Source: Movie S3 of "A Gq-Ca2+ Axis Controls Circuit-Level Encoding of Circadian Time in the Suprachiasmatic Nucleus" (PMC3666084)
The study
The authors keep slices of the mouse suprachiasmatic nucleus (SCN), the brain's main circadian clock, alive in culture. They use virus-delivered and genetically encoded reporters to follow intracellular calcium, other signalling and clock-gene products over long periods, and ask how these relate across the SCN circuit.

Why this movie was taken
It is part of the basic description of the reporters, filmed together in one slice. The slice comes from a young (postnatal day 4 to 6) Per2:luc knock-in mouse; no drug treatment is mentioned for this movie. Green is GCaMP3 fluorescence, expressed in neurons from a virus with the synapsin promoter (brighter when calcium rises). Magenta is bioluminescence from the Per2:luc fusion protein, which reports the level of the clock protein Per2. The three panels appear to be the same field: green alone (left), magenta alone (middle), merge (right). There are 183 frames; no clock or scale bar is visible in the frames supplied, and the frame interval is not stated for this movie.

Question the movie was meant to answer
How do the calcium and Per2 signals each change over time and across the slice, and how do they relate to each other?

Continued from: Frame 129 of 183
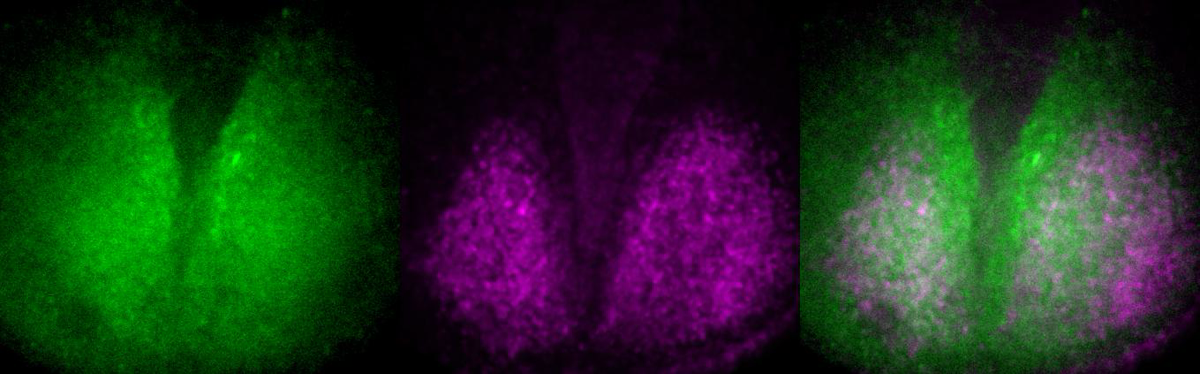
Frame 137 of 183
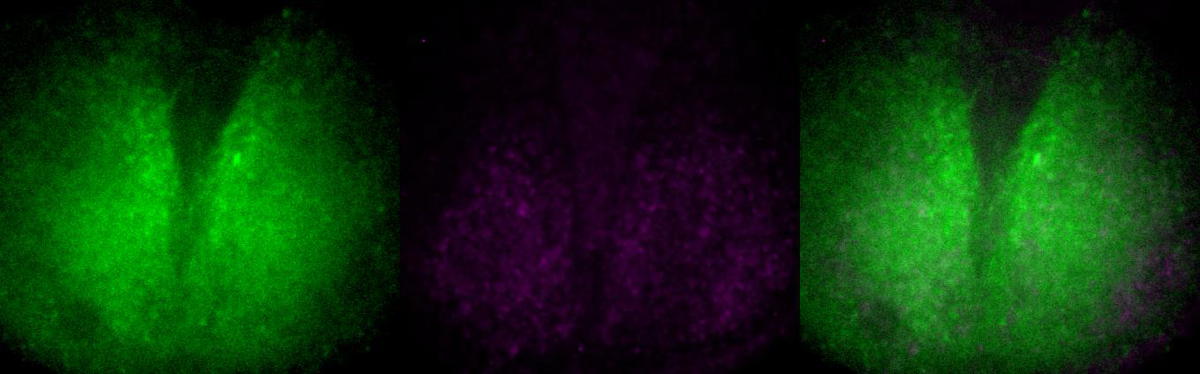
Neurons throughout both nuclei are clearing PER2 toward its trough while the cells beside the ventricle raise their calcium, so the two signals part for a third time at the same stage. PER2::LUC loses most of its displayed brightness in eight frames, about four hours if the roughly 48-frame cycle is near 24 h. Degradation must far outpace synthesis, probably because *Per2* is still repressed while the proteasome removes existing protein. Dorsal cells of the larger-looking nucleus fade early, and its ventrolateral cells keep a little more PER2. A few single cells in the smaller nucleus also outlast their neighbours, through later phase or higher expression.

GCaMP3 rises most along the ventricular margin and the dorsomedial edge, by about 6 to 7% in the strongest parts, and by only 2 to 3% in the central body, mostly as diffuse haze that could come from neuropil as well as somata. Calcium thus recovers first in the same cells that should make PER2 first, and before any new PER2 appears. Probably these neurons are returning to their daytime state. The ventrolateral, PER2-retaining tissue gains least, as before. Overall, PER2 should bottom out near frame 145, and sooner in the medial strips.

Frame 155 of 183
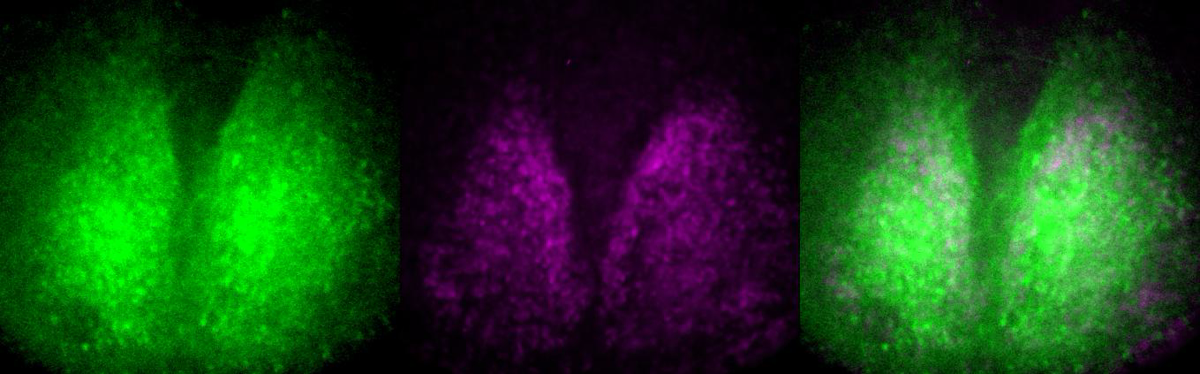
The clock has passed its fourth PER2 trough and begun another rise from the ventricular cells. The regions turn at different times: PER2::LUC is lowest around frames 139 to 141 in the medial strips, 145 in the centre and 147 laterally, so the strips are already emerging while interior cells are still dimming. The strips strengthen and extend dorsally through frame 152. The small ventrolateral patch in the smaller-looking nucleus also brightens ahead of its central neighbours, with a fainter partner in the other nucleus, so this early edge is a repeatable part of the phase map. The interior then fills in. The jump between frames 154 and 155 is about twice the usual step in both signals, so it probably marks a missing frame rather than a burst of synthesis.

Neuronal calcium shifts from the ventricular margin to the centre. GCaMP3 along the margin reaches a first maximum near frame 141, at the PER2 trough of the same cells, then levels off as their PER2 climbs. Central and ventral somata build from about frame 145 and are brightest at 155. Central neurons therefore reach high calcium while PER2 is low, supporting a local calcium lead. Calcium should turn over near frame 158.

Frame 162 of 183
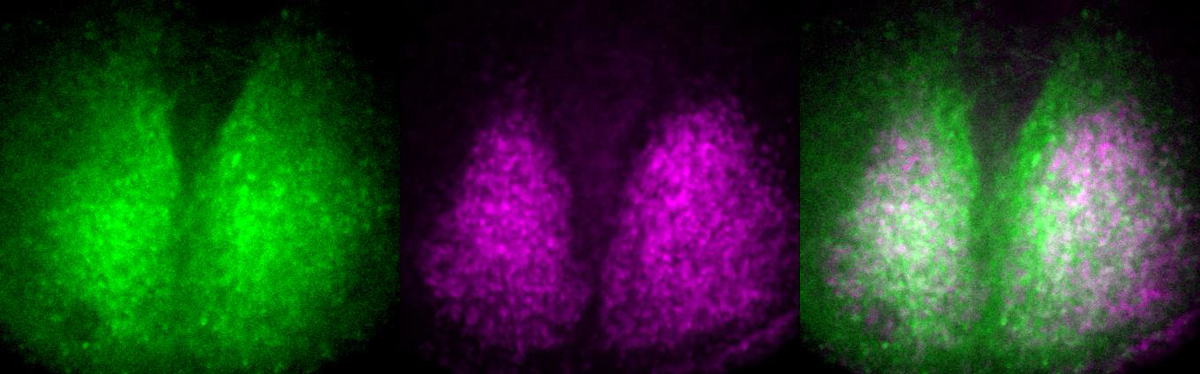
Calcium has turned over for another cycle while PER2 continues to build. GCaMP3 is at its maximum around frames 156 to 158, as predicted and about 48 frames after the last peak, then falls steadily. The central cores of both nuclei lose most, leaving a flatter haze with a few bright somata near the ventricle. Central neurons are probably reducing calcium entry and release, while *Per2* mRNA made earlier is still being translated faster than its protein is degraded.

PER2::LUC climbs smoothly through the interior. Dorsomedial clusters of the larger-looking nucleus are brightest but have stopped rising by about frame 160, its central cells follow, and ventral and lateral cells lag. The ventricular rim has also levelled off, as before. Almost nothing is clipped at this stage, although the same clusters were saturated at the equivalent point of the second cycle, so displayed PER2 is lower than it was. A thin PER2-rich strip beyond the ventrolateral border of this nucleus also brightens, with very little GCaMP3, so it may contain non-neuronal or untransduced cells with their own clock. PER2 should plateau near frames 167 to 169.

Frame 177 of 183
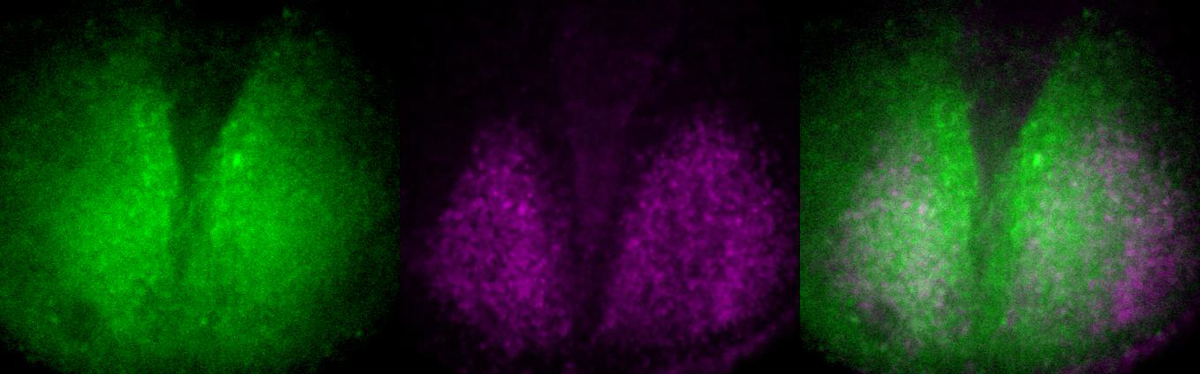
The clock has carried PER2 through a fourth peak and into rapid clearance, while neuronal calcium has fallen back to its floor. PER2::LUC plateaus around frames 166 to 168, as predicted. Four plateaus spaced about 48 to 49 frames apart show a sustained, coherent rhythm. Each is lower than the one before, and the unclipped lateral cells lose about a third of their peak between the first and the fourth. GCaMP3 peaks and troughs have meanwhile risen every cycle. Opposite trends in two reporters of one clock suggest luciferin depletion and growing viral expression rather than a weakening clock, though real damping of PER2 can't be excluded.

Ventricular-rim cells lose PER2 by frames 165 to 167 while the interior is still filling. Dorsomedial cells of the larger-looking nucleus fade next, and the lateral belt again retains PER2 longest. The strip beyond the ventrolateral border dims too, consistent with a rhythm of its own.

GCaMP3 drops until about frame 169 and is then flat through frame 177, with no clear recovery yet in the centre. A few juxtaventricular somata stay bright even at the trough, perhaps through high GCaMP3 expression or persistently raised calcium.

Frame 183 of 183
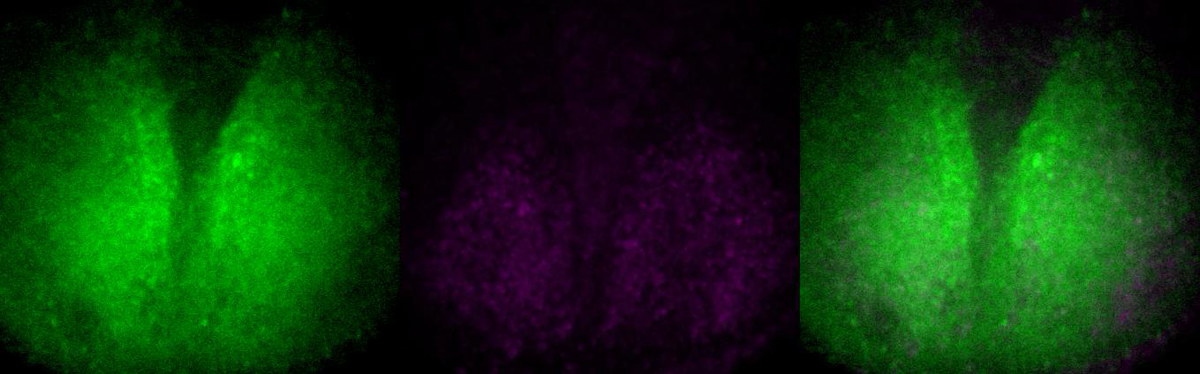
The network ends the movie with PER2 nearly cleared and calcium just starting its next rise beside the ventricle, the same stage as at frames 40, 85 and 137. PER2::LUC drops steeply through frame 180 and then more slowly, as expected when degradation depletes a pool that gets little new synthesis. The ventrolateral cells of the larger-looking nucleus keep a faint excess of PER2, and no ventricular cell has begun a new rise, so the overall trough, due about ten frames later, falls outside the movie.

GCaMP3 brightens mainly along both ventricular margins, by about 3 to 6%, and only slightly through the central haze, so the marginal cells again recover calcium first and before PER2.

Over almost four cycles, the two signals share a period of about 48 to 49 frames. In the centre, calcium peaks about 10 frames ahead of PER2, or a fifth of a cycle. At the margin, calcium's first maximum falls near the local PER2 trough, some 20 frames ahead of the local PER2 peak, though haze from the centre blurs its later part. Both signals repeat a margin-to-centre sequence, and calcium's is the longer of the two. The fixed order suggests one coupled clock times both, but doesn't prove calcium drives *Per2*.

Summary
Each SCN neuron runs a feedback loop in which PER and CRY proteins accumulate, repress their own genes and are degraded. Coupling between neurons keeps these loops in a fixed phase order. Over almost four cycles of 48 to 49 frames (roughly half an hour per frame if the period is near 24 h), PER2 plateaued near frames 22, 71, 120 and 167, and bottomed near 48, 97 and 145. Each rise began in cells along the third ventricle, spread dorsally and filled the central tissue, with most lateral and ventral cells last. The fall repeated that order. Central calcium peaked near frames 12, 61, 110 and 157, reached its floor as PER2 plateaued, and stayed low for some 20 frames. Calcium recovered first in the ventricular band (maxima near 43, 93 and 141), then in the centre. Displayed PER2 peaks fell by about a third over the movie while GCaMP3 rose each cycle, probably through luciferin depletion and growing viral expression rather than a failing clock.

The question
The movie answers clearly for timing and spatial order, and not for mechanism. Both signals share one period, and calcium peaks about 10 frames (a fifth of a cycle, some five hours) before PER2 across most of the tissue; compare frames 12 with 22, 61 with 71, 110 with 120 and 157 with 167. Other slices give 4 to 6 h in most cells (PMC5562299). PER2 makes a repeatable medial-to-lateral wave (frames 47–60, 93–108, 141–155), with the rim peaking 4 to 9 frames before the centre. Calcium also runs from margin to centre, over about 17 frames (frames 43–61, 93–110, 141–157). Out-of-focus haze, early PER2 clipping, uneven viral expression, a probable missing frame between 154 and 155 and the unstated interval limit exact phases, and the lead doesn't prove calcium drives *Per2*.

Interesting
First, the calcium lead seems to differ by region. At the margin, calcium's first maximum coincides with the local PER2 trough, some 20 frames before the local PER2 peak, against 10 frames in the centre. Other slices sometimes hold a small dorsal group with calcium nearly antiphasic to PER2 (PMC5562299). The early marginal rise is fairly certain because it repeats three times; its full waveform is not, because light from the centre may add the second marginal peak. Single-cell, optically sectioned calcium imaging would settle it. Whether firing causes these rises also needs recording, since elsewhere calcium peaks about 2 h before firing (PMC5290527).

Second, a thin strip beyond the ventrolateral border of the larger-looking nucleus cycles in PER2, peaking near frames 23, 71, 120 and 167 in step with the centre, with little GCaMP3. It could be glia, meningeal cells or untransduced neurons. The rhythm is fairly certain, its identity unknown; cell-type staining, then surgical separation or tetrodotoxin, would show whether it needs SCN signals.

Third, small ventrolateral patches, clearest in the smaller-looking nucleus, raise PER2 two or three frames before the central cells (frames 53, 100–104 and 149–154). They may be a second early-phase group, perhaps input-receiving neurons. Low to moderate confidence, from one slice; more slices, phase maps and VIP or GRP labelling would test it.

